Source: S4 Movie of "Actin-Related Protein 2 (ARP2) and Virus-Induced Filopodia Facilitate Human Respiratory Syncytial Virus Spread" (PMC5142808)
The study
The authors use siRNA to lower ARP2, a subunit of the actin-nucleating ARP2/3 complex, in human lung epithelial A549 cells, and test what this does to RSV infection and to the cells' shape and movement.

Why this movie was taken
It is a no-virus control in a set of live movies with control or ARP2 siRNA, with or without GFP-expressing RSV. The A549 cells stably express a 17-amino-acid actin-binding peptide fused to red fluorescent protein, so red reports F-actin. They received ARP2 siRNA for 48 h and were then mock-infected, so no viral GFP (green) is expected. Single-panel confocal time-lapse of sparsely seeded cells, about one image every 6 min, from 24 to 48 h after mock infection. The printed clock (h:min:s) starts at 0:00:00 and ends at 23:57:25; the coloured bar beside it marks time. No scale bar is given.

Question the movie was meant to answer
Without virus, how do ARP2-knockdown cells behave over a day, in their position, outline, surface protrusions and F-actin, for comparison with the other conditions?

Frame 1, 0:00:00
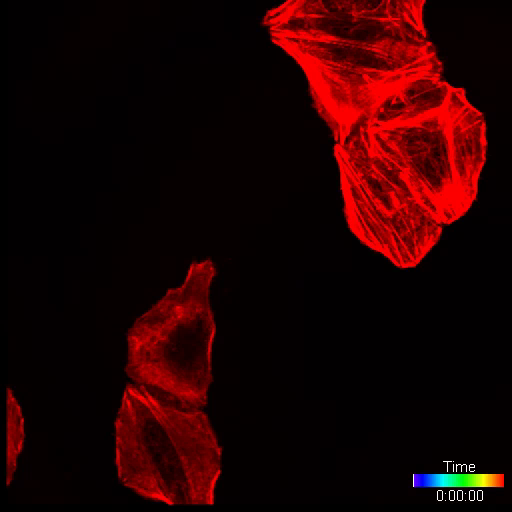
These A549 lung epithelial cells are attached, spread and held under tension by actin. The F-actin reporter shows thick, straight stress fibres crossing the cells of the upper cluster, converging at corners and running along margins. In other cells, such bundles are built from unbranched filaments, for instance from formins, and pulled by myosin II against focal adhesions. The ARP2/3 complex instead nucleates the branched networks that push out broad lamellipodia. The experiment lowers ARP2 and asks what shape, protrusion and movement remain over a day without virus; no GFP signal is seen, as expected for mock infection.

The clustered cells abut or partly overlap, and their free edges are mostly smooth and bundle-lined, with no obvious broad, ruffling lamellipodium. That fits reduced branched actin, but one frame cannot prove it, and knockdown in each cell is not visible. The lower pair shows a weaker signal and fewer thick bundles, though uneven reporter expression could explain the dimness, and saturation in the cluster prevents a fair comparison of F-actin amount. The upper cell of that pair extends a tapered, blunt-tipped process into open space, which could be an advancing protrusion or a retracting tail. The dark central areas are probably nuclei, which exclude F-actin.

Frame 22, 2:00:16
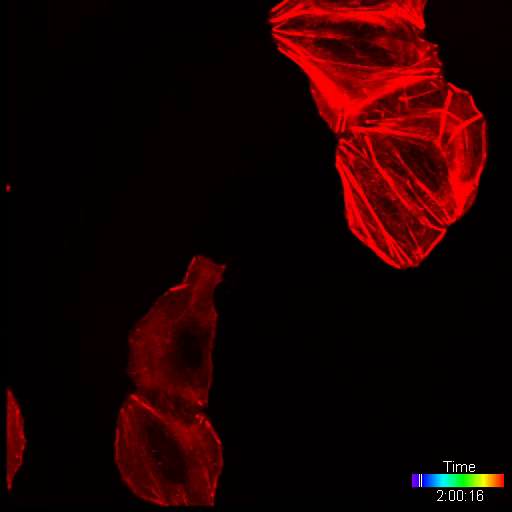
These ARP2-siRNA cells rebuild their internal actin over two hours while hardly moving. Cluster outlines and the lower pair's positions stay nearly fixed, yet the triangular bundle frame in the right-hand clustered cell comes apart stepwise. Its left corner loosens over the first hour and is gone by about 1:43. Fibres then fan from the junction with the upper cell, and a short oblique bundle now braces the outer margin. Probably myosin II pulls fibres together as some attachments release and others hold, so contraction continues without net translocation. Cells overlap here, so some bundles may belong to a neighbour.

The lower pair's upper cell slightly extends its process, whose tip flares into two corners by 1:20. That favours local protrusion over a retracting tail, and shows that some edge extension persists, through residual ARP2/3 or formins; the movie cannot say which. F-actin signal also falls in this cell, but bleaching or focus could contribute.

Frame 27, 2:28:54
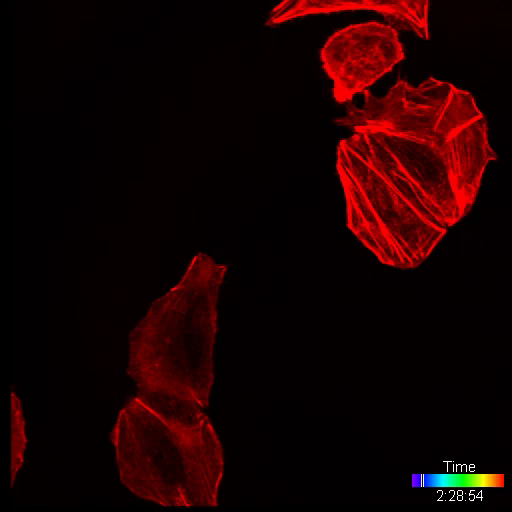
The middle cell of the upper cluster gives up its spread, tension-bearing shape and rounds up, most likely to enter mitosis. Its straight bundles first reorganise: by 2:11-2:17 they form curved arcs around a rounder, dark nuclear area while the outline holds. Between 2:17 and 2:23 the edges retract abruptly, and by 2:29 the cell is compact, with a strong F-actin rim and thin strands to its neighbours. In other cells, mitotic rounding involves adhesion loss and RhoA-driven myosin II contraction of the cortex; formins can build that cortex, so ARP2 knockdown need not prevent it. The nuclear dark area has become mottled, which fits nuclear envelope breakdown, but a change of optical plane in a taller cell would look similar. Early apoptotic contraction remains possible until division or blebbing is seen.

The neighbours stay anchored: the top cell shows a concave, bundle-lined edge, the lower one a ragged margin. Fan-like fibres persist there, so they belong mainly to the lower cells.

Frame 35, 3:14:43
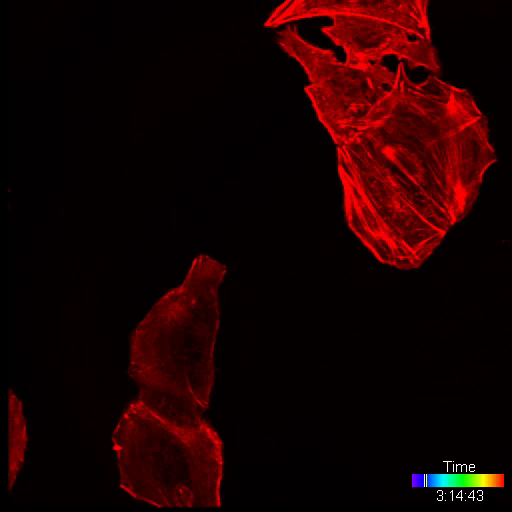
The rounded cell divides and its two daughters flatten again, which confirms mitotic rounding and makes the apoptotic reading very unlikely. It shrinks to a compact, F-actin-rich ball by 2:46 and elongates by 2:52. At 2:57 two lobes flank an intense waist, most likely the cleavage furrow, where in other cells RhoA drives formin-built filaments and myosin II to constrict. So this cell can complete at least furrowing under ARP2 siRNA; final separation is not resolved, and a bright patch persists between the daughters.

By 3:09 both daughters have spread into thin sheets, one under the top cell, the other against the lower cells with an arm toward the top cell's corner. They probably reuse adhesions and fibres left during rounding. Spreading this fast suggests residual ARP2/3 or alternative actin assembly; thick stress fibres have not yet returned.

In the lower clustered cells, the oblique brace fades and bundles rearrange inside a stable outline. The separate pair stays put.

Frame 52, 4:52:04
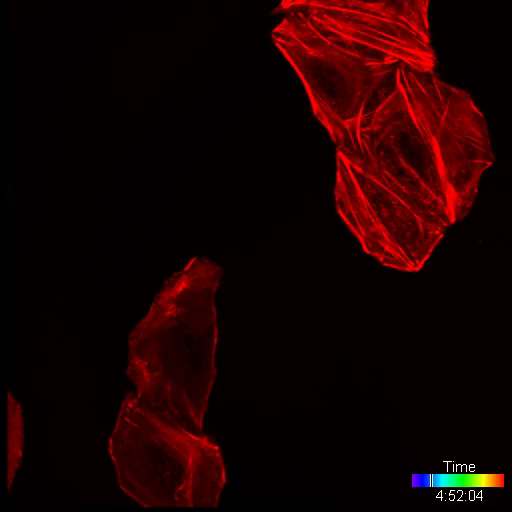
The two daughters return to interphase architecture, rebuilding tension-bearing actin and sealing back into the cluster. The small gaps beside the lower cells close within about 30 minutes, but the larger gap at the top cell's corner narrows more slowly: it is about half its 3:15 size at 4:06 and almost closed by 4:52. The left daughter's notched free edge straightens into a smooth, bundle-lined margin by about 4:00, and a dark, probably nuclear area then becomes clear. Thick parallel fibres fill the region under the top cell, though overlap hides which belong to the second daughter. Probably RhoA-driven formins and myosin II assemble these bundles as adhesions mature, which ARP2 siRNA evidently does not block.

In the lower clustered cells, scattered fan fibres give way to one long cable from the upper apex to the lower right corner while the outline barely moves. Probably myosin II has drawn the fan together, though a belt along a cell border is not excluded.

In the separate pair, the upper cell's process stops lengthening. Its left flank fills outward with patchy F-actin, turning the narrow arm into a broad taper. At its rear it pushes a pointed corner down along its neighbour between about 3:15 and 4:23, so their border becomes oblique. This looks like local protrusion at both ends, perhaps from residual ARP2/3, without translocation.

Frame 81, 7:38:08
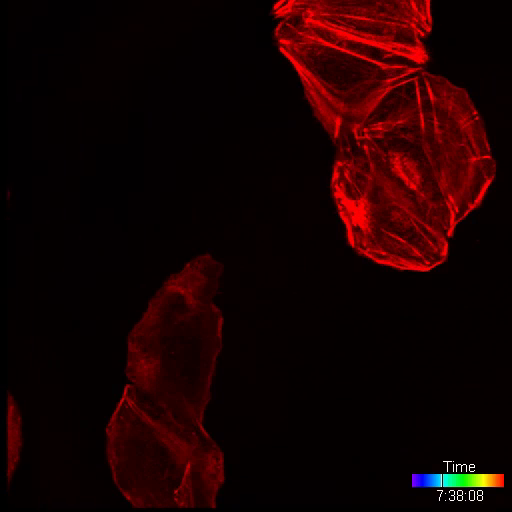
The lower clustered cells trade long, straight tension cables for edge bundles and compact actin patches, still without leaving their place. The long cable frays into parallel fibres by 5:20-5:49, then thins to a few strands. Because its strands separate while the cluster outline holds, it was more likely a stress-fibre bundle than an actin belt along a cell border. In the lowest cell, a short pointed process appears beside the tip at 5:20, and the pointed bottom then squares off into a blunter, bundle-lined edge. Oblique fibres on its free side give way from 5:49 to a dense margin-side patch. Probably some attachments released and myosin II gathered the slack fibres; a ruffle or fold could look similar. A mottled patch from 6:41 near the formerly dark centre may be dorsal actin, or a focus shift.

The left daughter forms bundles along its border with these cells, consistent with maturing tension.

In the separate pair, the flank's F-actin patches fade by about 6:46, then re-form by 7:20-7:38 while the gained width stays. The assembly there is therefore recurrent and local, and it adds no further advance. Neither cell migrates.

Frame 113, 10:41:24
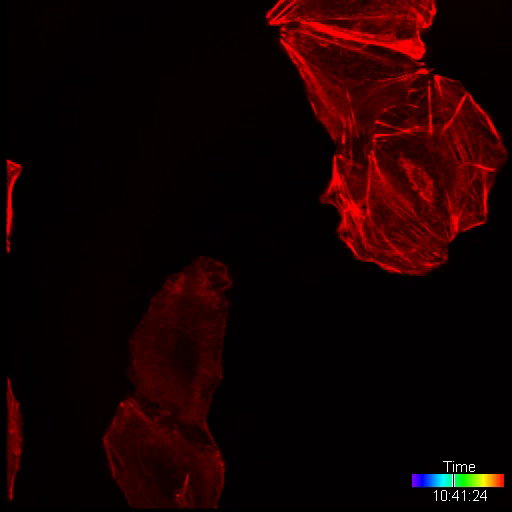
The right-hand clustered cell shifts from a smooth, evenly braced margin to one held at discrete anchor points. Short fibres at its edge lengthen inward by 9:10-9:38 while curved bundles sweep inside, and by 10:41 its margin has corners joined by straight or concave bundles. This resembles the network of other cells, in which dorsal fibres growing from focal adhesions carry no myosin and link contractile transverse arcs to those adhesions (PMC4714978).

The lowest cell gathers its dense marginal patch into a star of F-actin around a small dark centre by 10:07-10:18. The star then shrinks to a thin remnant by 10:36 as that margin becomes ragged and pushes out small points, while fine parallel fibres fill the body. Probably local adhesion and tension are being remodelled. The mottled patch persists as a sharp oval, favouring actin over the nucleus over a passing focus shift.

Near the top cell, parallel fibres condense into the thickest bundle in the cluster, so tension there concentrates rather than spreads. In the separate pair, the upper cell's tip widens with looped, ruffle-like F-actin, and dark gaps suggest a loosening contact. A cell beyond the left border extends an edge into view. The established cells still do not migrate.

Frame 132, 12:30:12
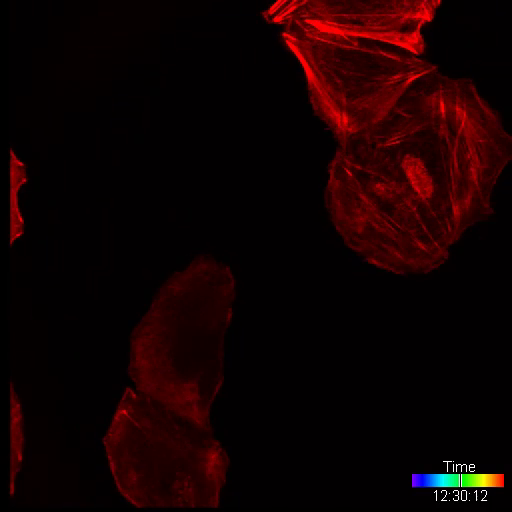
The lowest clustered cell replaces a pointed, pulled-in margin with a smooth, convex one while losing much of its F-actin. Its marginal star flickers rather than fades: it is strong at 10:47 and 11:04, nearly gone at 11:10, back as a rosette around a small dark hole in the single image at 11:38, and nearly gone again by 11:44. Meanwhile the bays between the points fill outward. By 12:30 the cell's signal is about half its 10:41 level, a larger loss than in its neighbours or the pair. In other cells, dorsal ruffles and engulfing cups make such rings with ARP2/3, so residual complex is plausible; contractile collapse of released bundles could look similar. Straight bundles along its upper border also disappear by 11:16, so tension probably falls as the edge spreads.

The right-hand cell adds bracing inside: long parallel cables form near its border with the lowest cell by 11:38. Its outer edge stays bundle-lined until at least 12:24 while one corner advances. The left daughter thickens its free-edge bundle.

In the separate pair, the ruffled tip becomes smooth and the contact gaps largely close, so the loosening I suggested was temporary. The cells reshape but do not migrate.

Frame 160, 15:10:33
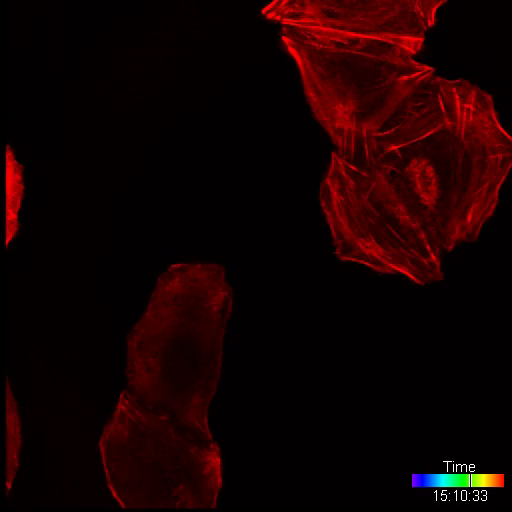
The lowest clustered cell puts its smooth, spread edge back under tension. Straight oblique fibres lengthen through its body by 13:21, its margin gains corners by 13:50, and from about 14:36 a bundle lines a straighter lower edge ending in a point. This bundle looks thickest at 15:10, but F-actin signal rises in the whole field then, the unconnected pair included, so part of that thickening is probably a change of optical plane. The straight, cornered outline is already clear in earlier images. Probably adhesions strengthen at the corners while myosin II pulls formin-built fibres between them, so the earlier relaxation was one phase of a reversible cycle.

Where the left daughter meets this cell, short parallel fibres appear by 13:50 and multiply into a row crossing the border region. They may be anchored at cell-cell or matrix adhesions; overlap hides which. Nearby short bundles merge into one long oblique strand.

The right-hand cell keeps its long inner cables until about 14:41, then retains mainly short upper fibres as its lower edge fills outward.

In the separate pair, the upper cell's rounded tip flattens between two corners. Local protrusion persists, but still without migration.

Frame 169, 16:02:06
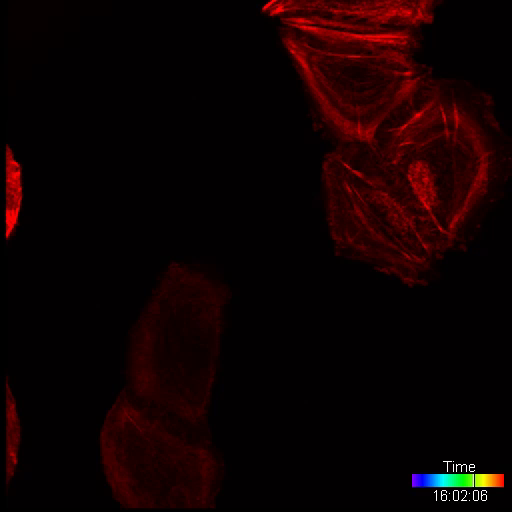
The clustered cells appear to shift from bundle-braced margins to actin arcs inside thin, ragged rims, but much of this is probably the optical plane rising off the substrate. Basal edge bundles fade together from about 15:27 in the cluster and in the unconnected pair, while the bright cell at the left border brightens. I would therefore not read this as a shared loss of adhesion or F-actin.

Within that limit, the right-hand cell's curved bundles sharpen into one band from 15:39 to 16:02, meeting a straight strand at its lower corner and a short radial fibre on its outer side. The left daughter shows a continuous U-shaped band around its probable nuclear area. Both fit dorsal, myosin-bearing arcs as described in other cells; whether they newly condensed or simply came into focus is unclear. A small round void with an actin rim lies between the lowest and right-hand cells from about 15:16 and is gone by 16:02; it could be a transient gap or a vacuole.

The fainter second mottled oval in the lowest cell, already discernible in earlier hours, sharpens by 15:44. One per cell suggests nuclei or their actin caps, weakening my earlier preference for dorsal actin over a focus effect. No cell migrates.

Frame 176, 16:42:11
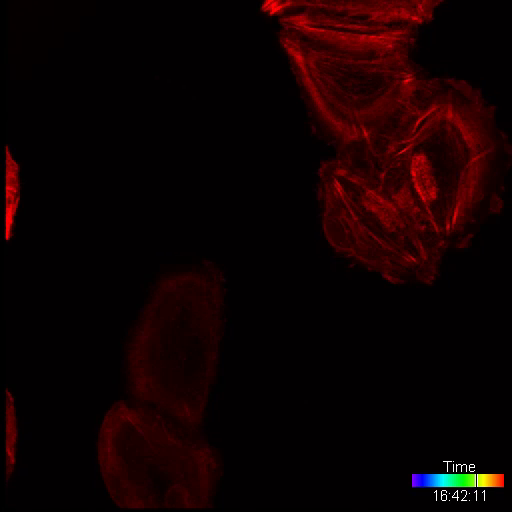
The right-hand clustered cell's arc band becomes more angular without gaining a clear new anchor. The radial fibre that crosses it toward the outer rim has been there since at least 15:44 and stays. The two short upper fibres persist until about 16:13-16:19, then one remains near the top of the band, where oblique strands from the left daughter's side strengthen and the band comes to a point by 16:42. In other cells, dorsal fibres link contractile arcs to focal adhesions (PMC4714978), so tension may be focusing on that corner. The plane is still high, however: basal fibres remain weak in the cluster and in the unconnected pair, so a drifting focus could reveal or hide the same strands. The thin rim outside persists.

In the left daughter, the U-shaped band loses definition at its lower apex after 16:13 while oblique fibres strengthen toward the lowest cell, so tension may be redirected across that border. The lowest cell sharpens long paired fibres, yet its lower-left margin rounds outward.

Both mottled ovals persist, but a fainter patch now lies between them and the brighter one borders a darker area, so my nuclear reading is less secure. The separate pair stays dim and in place.

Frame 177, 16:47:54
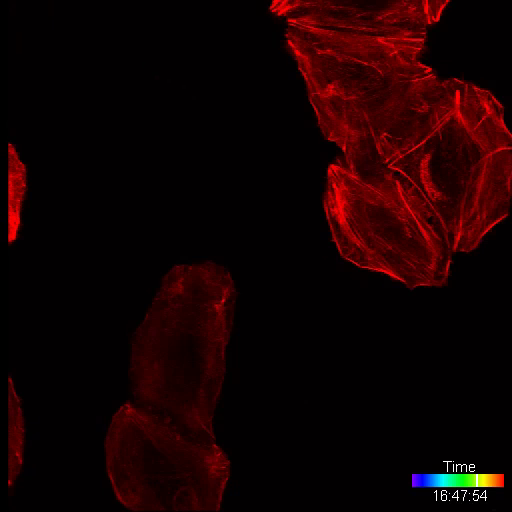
The cells have not suddenly rebuilt their actin. The optical plane has most likely dropped back to the adhesive base, because sharp stress fibres and bundle-lined margins return together, within one frame, in the cluster and in the unconnected pair. The whole field also shifts sideways in the same step, by roughly a twentieth of a cell width, so this is not migration. The cells therefore probably kept their basal adhesions and tension throughout, and the ragged rims belonged to a higher plane.

At this level, the right-hand cell is braced by straight cables meeting at its junction with the left daughter, and by a short, thick fibre joining them at the top. The lowest cell holds dense bundles along its free flank and a cable near its opposite border, where small dark gaps separate it from the right-hand cell. The left daughter's U-shaped band is gone, which supports a dorsal arc.

The right-hand oval becomes a ribbed crescent beside a dark, probably nuclear area and the lowest cell's oval vanishes, favouring raised actin over nuclei.

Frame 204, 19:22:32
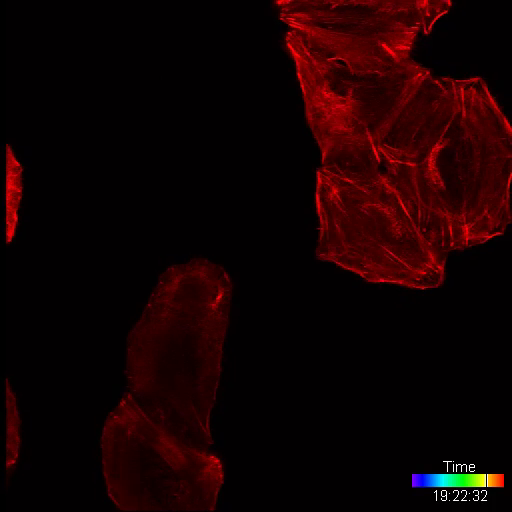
The right-hand clustered cell gives up its few long cables and spreads tension over many short, edge-anchored fibres. The lower of the two cables meeting at its junction with the left daughter fades by 18:08. The upper one kinks by 18:42, leaving a short stub by 19:22, as if an attachment along it had taken load. Meanwhile the single short upper fibre becomes a parallel set, similar fibres line the lower margin, and curved strands surround the dark nuclear area. Probably new adhesions seed formin-built fibres while myosin II redistributes pull. The ribbed crescent persists, so it is a stable structure.

The lowest cell flares with F-actin along its margins and upper border at 18:02, mostly within one image, while the right-hand cell changes little; this looks like a brief local pulse. It then squares off, gaining a lower-left corner, and the notch between it and the left daughter nearly closes. Its mottled patch is visible again by 17:10, so its disappearance at 16:47 was weak evidence against a nuclear structure.

The left daughter gathers diffuse F-actin near its free side from 18:53. A slit opens near its border with the top cell by 18:25-18:36, then becomes an actin-rimmed hole, suggesting a local loss of contact or adhesion. In the separate pair, oblique bundles strengthen near the cell border. No cell migrates.

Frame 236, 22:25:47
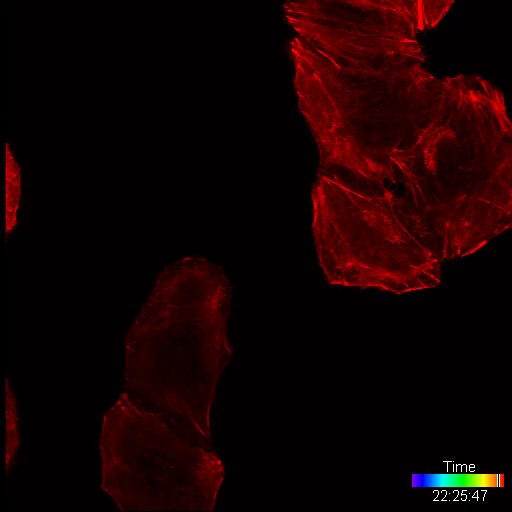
The lowest clustered cell runs through a pulse of marginal F-actin assembly and contraction, then settles back into a braced shape. A first band lines its flank and upper border at 19:56-20:08 and weakens by 20:20. Its margin then brightens by almost half within one image at 20:25 and stays high until about 21:00. The band smooths into a U-shaped arc by 20:54, then lies farther inside a widened thin rim at 21:22. By 22:25 it has largely dispersed, leaving straight edges with corners. The right-hand cell and the separate pair do not rise with it, so focus alone is unlikely to explain this. Probably myosin II condenses edge actin into a transverse arc while the rim protrudes; residual ARP2/3 or formins could supply filaments.

The left daughter makes its own diffuse F-actin patches near its lower free side, strongest at 20:03 and 21:11 and out of step with the lowest cell, so such pulses are not confined to one cell.

Where the lowest cell meets the left daughter and right-hand cell, a small gap enlarges irregularly into a two-lobed opening, suggesting that pull exceeds local adhesion. The hole near the top cell closes by 19:51, so that loss was temporary.

The right-hand cell thickens its outer-edge bundle by 20:54, then splays it into shorter bundles as its upper corners round. The separate pair loses its oblique bundles. No established cell migrates.

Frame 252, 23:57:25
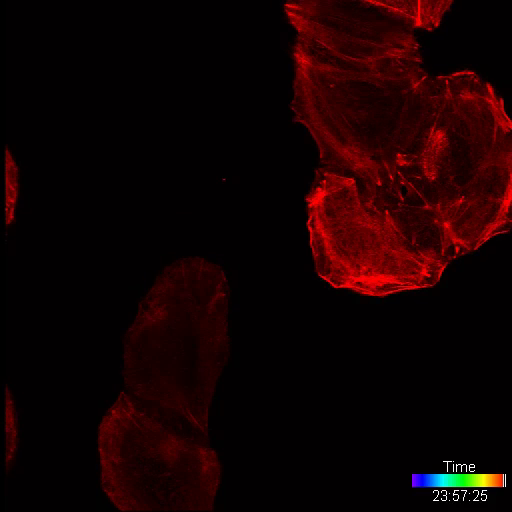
The lowest clustered cell starts another round of marginal F-actin assembly, now ending with a rounder outline and a more independent border. Its flank and lower edge flare at 22:42 and fade by 22:48-22:54. Lower-edge actin then rebuilds from 23:11, and a curved band lines the flank by 23:40. By 23:57 its body signal is denser, the long bundle along its upper border is gone, and a sharp, stepped edge faces the neighbours. Probably myosin II is drawing the cell body inward, though an overlapping fold is possible; the movie ends before any outcome.

The gap beside it shrinks to a slit, so that loss of contact was largely reversible. Beyond it, the right-hand cell gathers short fibres into a star-like focus. The left daughter regains a U-shaped band as its free edge becomes pointed, fitting a recurring dorsal arc. It and the top cell dim together from about 23:05, so a higher focal plane may contribute.

Over the day, one of these ARP2-siRNA cells divides, and the others protrude locally and repeatedly remodel F-actin. The pair spreads to cover about a fifth to a quarter more area, and the lowest cell's far edge advances by about a quarter of its width, yet the established cells barely migrate. One movie cannot attribute that to ARP2 loss.

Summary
A549 cells hold their shape by balancing adhesion, myosin II pull on straight actin bundles, and edge protrusion. ARP2 siRNA should weaken mainly the branched networks behind protrusion. At 0:00 the clustered cells are braced by thick stress fibres, while the separate pair shows fewer bundles.

One clustered cell rounds at 2:23, furrows by 2:57 and has two flattened daughters by 3:09. These rebuild tension-bearing fibres and close most gaps by 4:52. The lower clustered cells then remodel in place. Long cables fray by 5:49, a pointed margin becomes smooth and convex by 12:30 while that cell's F-actin signal halves, and straight edges with corners return by 14:36. The apparent fibre loss and recovery around 15:27-16:48 is probably a focus change. Marginal F-actin pulses follow at 18:02, 20:03-21:00 and from 22:42 to the end.

The separate pair changes mainly at its upper cell, whose narrow process becomes a broad, rounded end by 12:30. The pair spreads to about a fifth to a quarter more area. Its fading signal may reflect bleaching.

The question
The movie answers the descriptive question partly. Without virus, the established cells barely change position: the pair's centre moves less than a twentieth of a cell width over the day, apart from small field shifts. Outlines alternate between smooth, cornered and ragged. Protrusions are mostly local, with brief ruffle-like edges (10:41) and no sustained broad lamellipodium or long filopodia resolved. Stress fibres are repeatedly rebuilt, and no viral GFP appears.

In the study's mock-infected control-siRNA movie, cells look different: edges are spiky and send out brief, thin fans, outlines typically change by about 15% per hour against about 4% here, and one cell moves by roughly 0.8 of its diameter. That fits weaker protrusion after ARP2 loss. However, it compares one field each, and the control cells are mostly isolated while these touch neighbours, which alone could hold them in place. F-actin amount cannot be compared reliably because of early saturation, focus changes and probable bleaching, and knockdown is not shown per cell.

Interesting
1. The dividing cell furrows and respreads within about 45 minutes of rounding (2:23-3:09). A control-siRNA cell takes similarly long from rounding to furrow. In fibroblasts, acute Arp3 loss abolishes lamellipodia yet enhances spreading, with more FMNL2/3 formins, and signs of cytokinesis problems appear (PMC7882613). Residual ARP2/3 or formins could therefore support this division. I am confident of division but not of the mechanism, or of knockdown in this cell. Compare CK-666 and the formin inhibitor SMIFH2, then stain the same cell for ARP2.

2. The lowest clustered cell repeatedly builds and disperses marginal F-actin (10:47-11:38, 18:02, 20:03-21:00, 22:42-23:57). Several flares last a single image, about 6 minutes, and the left daughter makes its own at 20:03 and 21:11. This could be a Rho-myosin cycle that trades edge spreading against tension. Arp2-knockout A549 cells lose Rac1-induced ruffling (PMC13595987), so true ruffles here would argue for incomplete knockdown. I am fairly sure of the pulses, but not that they are regular. Image faster, with a RhoA sensor and myosin light chain in control and knockdown cells, and inhibit ROCK.

3. A mottled, ribbed F-actin patch near the border of the lowest and right-hand cells is visible at 12:30, 16:47 and 23:57. It could be dorsal actin, a perinuclear cap or a cell overlap. My confidence is low, as is my certainty that it is one structure throughout. Z-stacks with nuclear, membrane and cortactin markers would separate these readings.

